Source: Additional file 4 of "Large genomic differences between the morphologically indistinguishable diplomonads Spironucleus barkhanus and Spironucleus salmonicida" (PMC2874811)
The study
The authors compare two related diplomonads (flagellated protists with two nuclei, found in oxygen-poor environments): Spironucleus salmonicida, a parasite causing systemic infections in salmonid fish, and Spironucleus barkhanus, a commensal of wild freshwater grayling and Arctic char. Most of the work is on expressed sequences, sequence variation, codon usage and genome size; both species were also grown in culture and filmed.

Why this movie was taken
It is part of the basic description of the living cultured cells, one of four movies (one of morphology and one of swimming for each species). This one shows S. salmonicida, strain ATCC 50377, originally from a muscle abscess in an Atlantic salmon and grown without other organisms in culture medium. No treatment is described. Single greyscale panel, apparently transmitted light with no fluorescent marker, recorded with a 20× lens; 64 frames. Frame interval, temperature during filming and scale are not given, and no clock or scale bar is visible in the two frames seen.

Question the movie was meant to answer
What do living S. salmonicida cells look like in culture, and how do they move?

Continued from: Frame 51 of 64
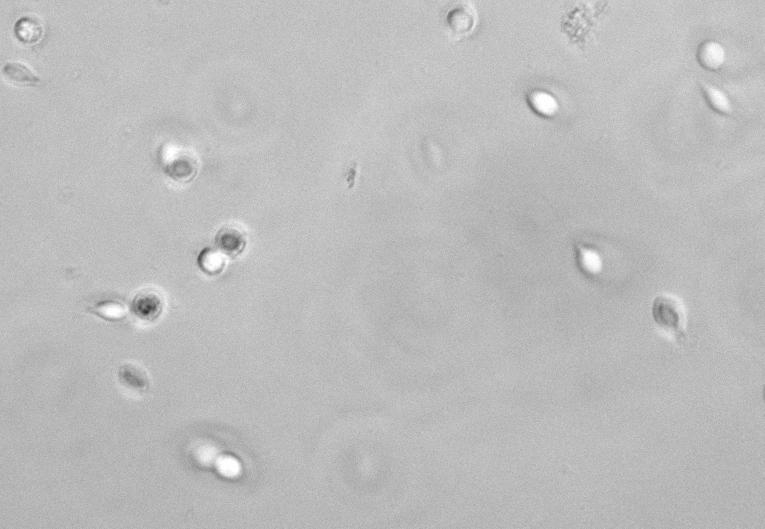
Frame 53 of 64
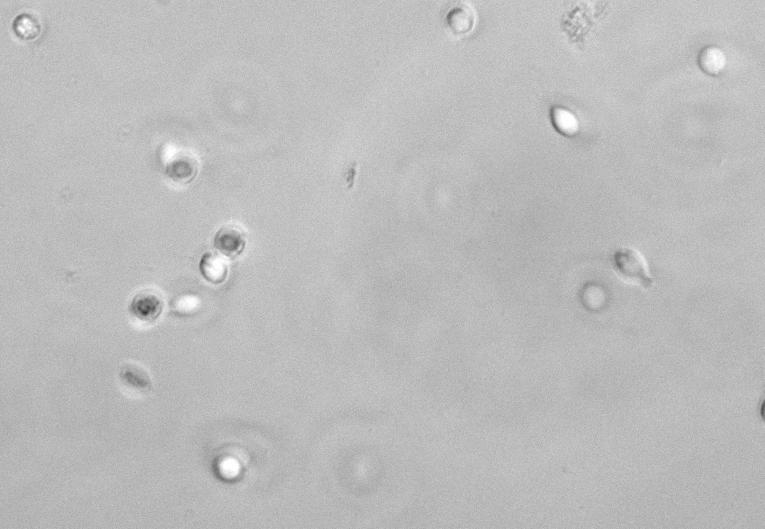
The swimmers use depth to pass each other without colliding. The tailed cell that had reached the granular round cell overlaps it, then emerges on the far side, blurred and with its tail end nearest the round cell, which does not move. This settles the earlier uncertainty: the swimmer most likely passed over or under it, without firm contact.

The converging cells also separate in depth. The bright one, which had earlier passed the particle, loses its tail outline and fades to a faint disc with little sideways advance, so it is probably swimming end-on, away from focus. The darker newcomer keeps a clear outline and covers more than a body length, stalk trailing. Two other tailed cells leave at opposite edges, blunt end first, again arguing against a shared current.

The blurred slow oval cell slides across its sharper neighbour until only a faint rim shows, supporting different depths. In one long-standing pair, a member shifts slightly and changes focus beside its nearly fixed partner, probably tilting, with no sign of division.

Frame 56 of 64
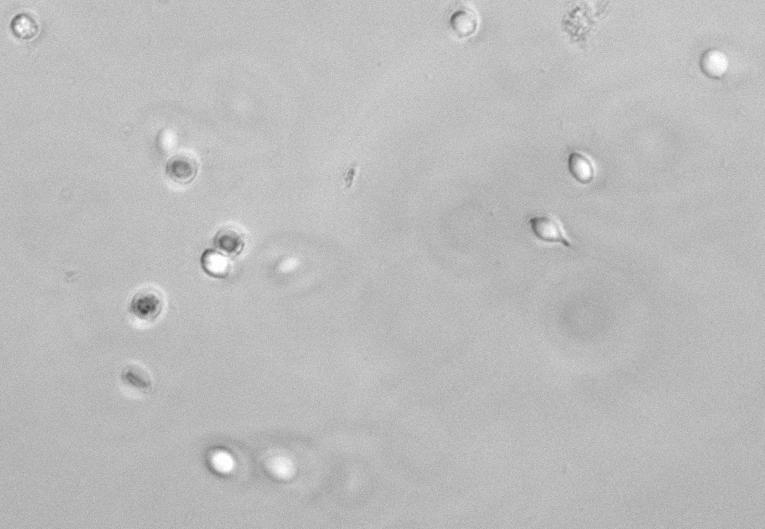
The swimmers keep separate courses and speeds, and close passes still end without attachment. The stalked newcomer covers about two body lengths toward a spindle-shaped swimmer. Its granular, shadowed body becomes bright and sharply outlined, showing a change of depth, while the stalk trails steadily, as expected if the anterior flagella pull. Its leading end now looks tapered, so "blunt end first" may partly reflect tilt and focus. The cell that had faded to a disc spreads into a faint shadow with little sideways movement, supporting the earlier reading that it is swimming end-on, away from focus.

The blurred swimmer beside the granular round cell travels roughly three body lengths on, skirting a long-standing pair that shifts only slightly, so it probably passed at another depth. The slow oval cell emerges from its overlap and moves clear, while its neighbour tilts and shifts slightly the other way; this was a crossing, not binding. In the other long-standing pair, the dim member slides outward until the two barely touch, again favouring loose association over division.

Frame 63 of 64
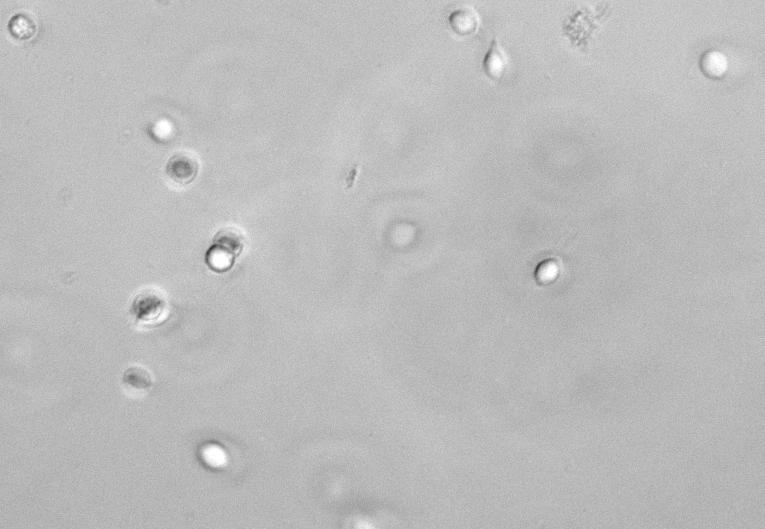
The swimmers keep turning while a long-standing pair comes apart: its dim member brightens, shifts sideways and leaves a clear gap, while its round partner stays put. That argues against a firm tether or late division, though separation in depth could contribute. In the other pair, the bright member slides back over its partner.

The stalked swimmer briefly trails a fine thread, probably its recurrent flagella. It then curves, loses its stalk outline and fades to a disc as its sideways advance slows, so it is probably tilting and leaving focus. The spindle cell swings its body axis through a smooth turn over about four body lengths, which unequal anterior beating could produce.

Two newcomers enter from different edges, tails behind. One overlaps a dark round cell that barely moves; contact is unclear. The slow oval cell travels about three body lengths to the edge at the same steady half body length per frame it has kept since it came into view. Its constant pace past two neighbours fits slow but continuous swimming, though its flagella are not seen.

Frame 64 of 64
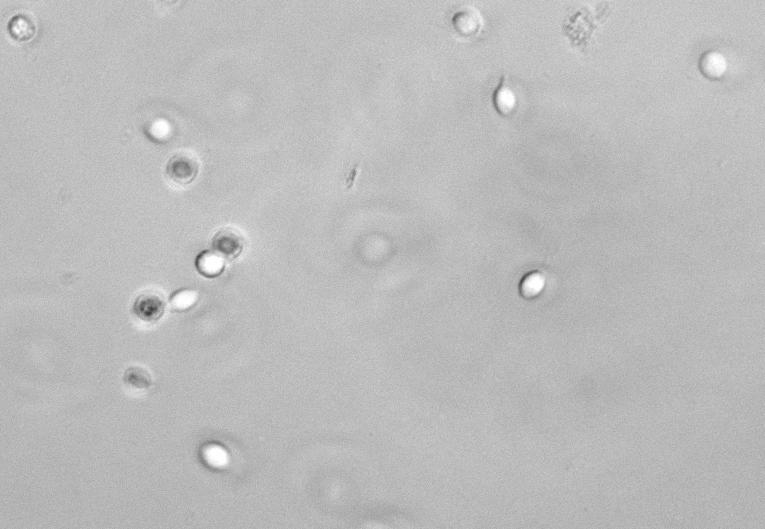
The population ends as it began, with individual swimmers moving among cells that barely shift. A bright spindle cell now lies beside the dark round cell. It is most simply the newcomer that overlapped it, having passed over or under, since the round cell stays put and its outline is clear again; firm attachment is unlikely. The tailed cell near the ragged clump advances about a body length, blunt end first with its stalk trailing, while a compact swimmer covers roughly half that.

The faint disc still moves about a body length sideways as it fades, so its loss of focus does not mean it has slowed or is swimming purely end-on. In the overlapping pair, the bright member slides outward around its fixed partner, again fitting loose contact at different depths.

Over the whole movie, the cells swim and steer independently in three dimensions, probably by anterior flagellar beating, which stays unresolved. No division or lasting attachment of a swimmer was seen.

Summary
*Spironucleus salmonicida* trophozoites live here as single swimmers among round cells that barely move. From other work, six anterior flagella beat at the front, and two recurrent ones run through the body and emerge behind. The movie fits forward pull from the front: tapered cells travel blunt end first with a stalk trailing (from frame 5), sometimes extended by a fine thread (frames 17, 35, 63). The strokes are never resolved.

Cells head in different directions at different speeds past still neighbours, which excludes a shared current as the main cause. They curve, turn sharply (frames 17, 27) and nearly reverse (frame 39), probably through uneven anterior beating. They also cross depths, so one cell can look stalked, oval or disc-like. Close encounters end in separation (frames 8, 15, 45, 56); one slow oval cell passes two neighbours without changing pace. Two cells that had stayed in place swim away, one by frame 8 and one by frame 45. Two touching pairs persist for long stretches; one separates by frame 63. No division was seen. Without a frame interval or scale, true speeds are unknown.

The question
The movie answers this partly. Living cells are pear- or spindle-shaped with a posterior stalk (frames 1, 15, 49), alongside round or oval cells. Some round outlines are tilted swimmers (frames 12, 13), and two belonged to settled cells that later swam (frames 8, 45). Others stay in place throughout, and their condition is unknown. The study's 40× movie of the same species shows cells that look round or oval while long flagella keep moving around them, so a round outline need not mean a dying cell.

Movement is answered clearly at whole-cell level: the cells swim individually, stalk trailing, on straight or curved three-dimensional paths with occasional sharp turns (frames 5, 21, 27, 39, 49). The mechanism is not shown. Individual anterior flagella are unresolved, body rolling is only suggested (frame 32), and the two nuclei cannot be identified.

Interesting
1. Mobile pairs. In two pairs, one member swings or slides around a nearly fixed partner at another depth (frames 12, 35). One pair formed by approach (frame 32) and separated (frame 63). Tangled or sticky flagella could hold them loosely. I am confident about the movement, but unsure about contact. Three-dimensional imaging with labelled flagella and membranes would test it.

2. Settled cells that leave. Two small dark-centred cells wobble between round and tapered outlines in place, then swim off (frames 8, 45). Attachment by the front end could explain this: an anterior structure lies where these cells appear to attach to substrates (PMC4863580). Some still cells may therefore be resting or weakly attached, not dying. I am sure that both cells left, but attachment is a guess, and no cell was seen to swim in and settle for good. Long tracking with a viability dye, on adhesive and non-adhesive surfaces, could separate these states.

3. Sharp turns. Cells redirect abruptly, sometimes without visible contact (frame 27) and once beside a neighbour (frame 39). Turning could be spontaneous or triggered by touch or flow. The turns are clear, but their cause is a guess. High-speed imaging of flagella, with turning rates compared at different cell densities, would help.

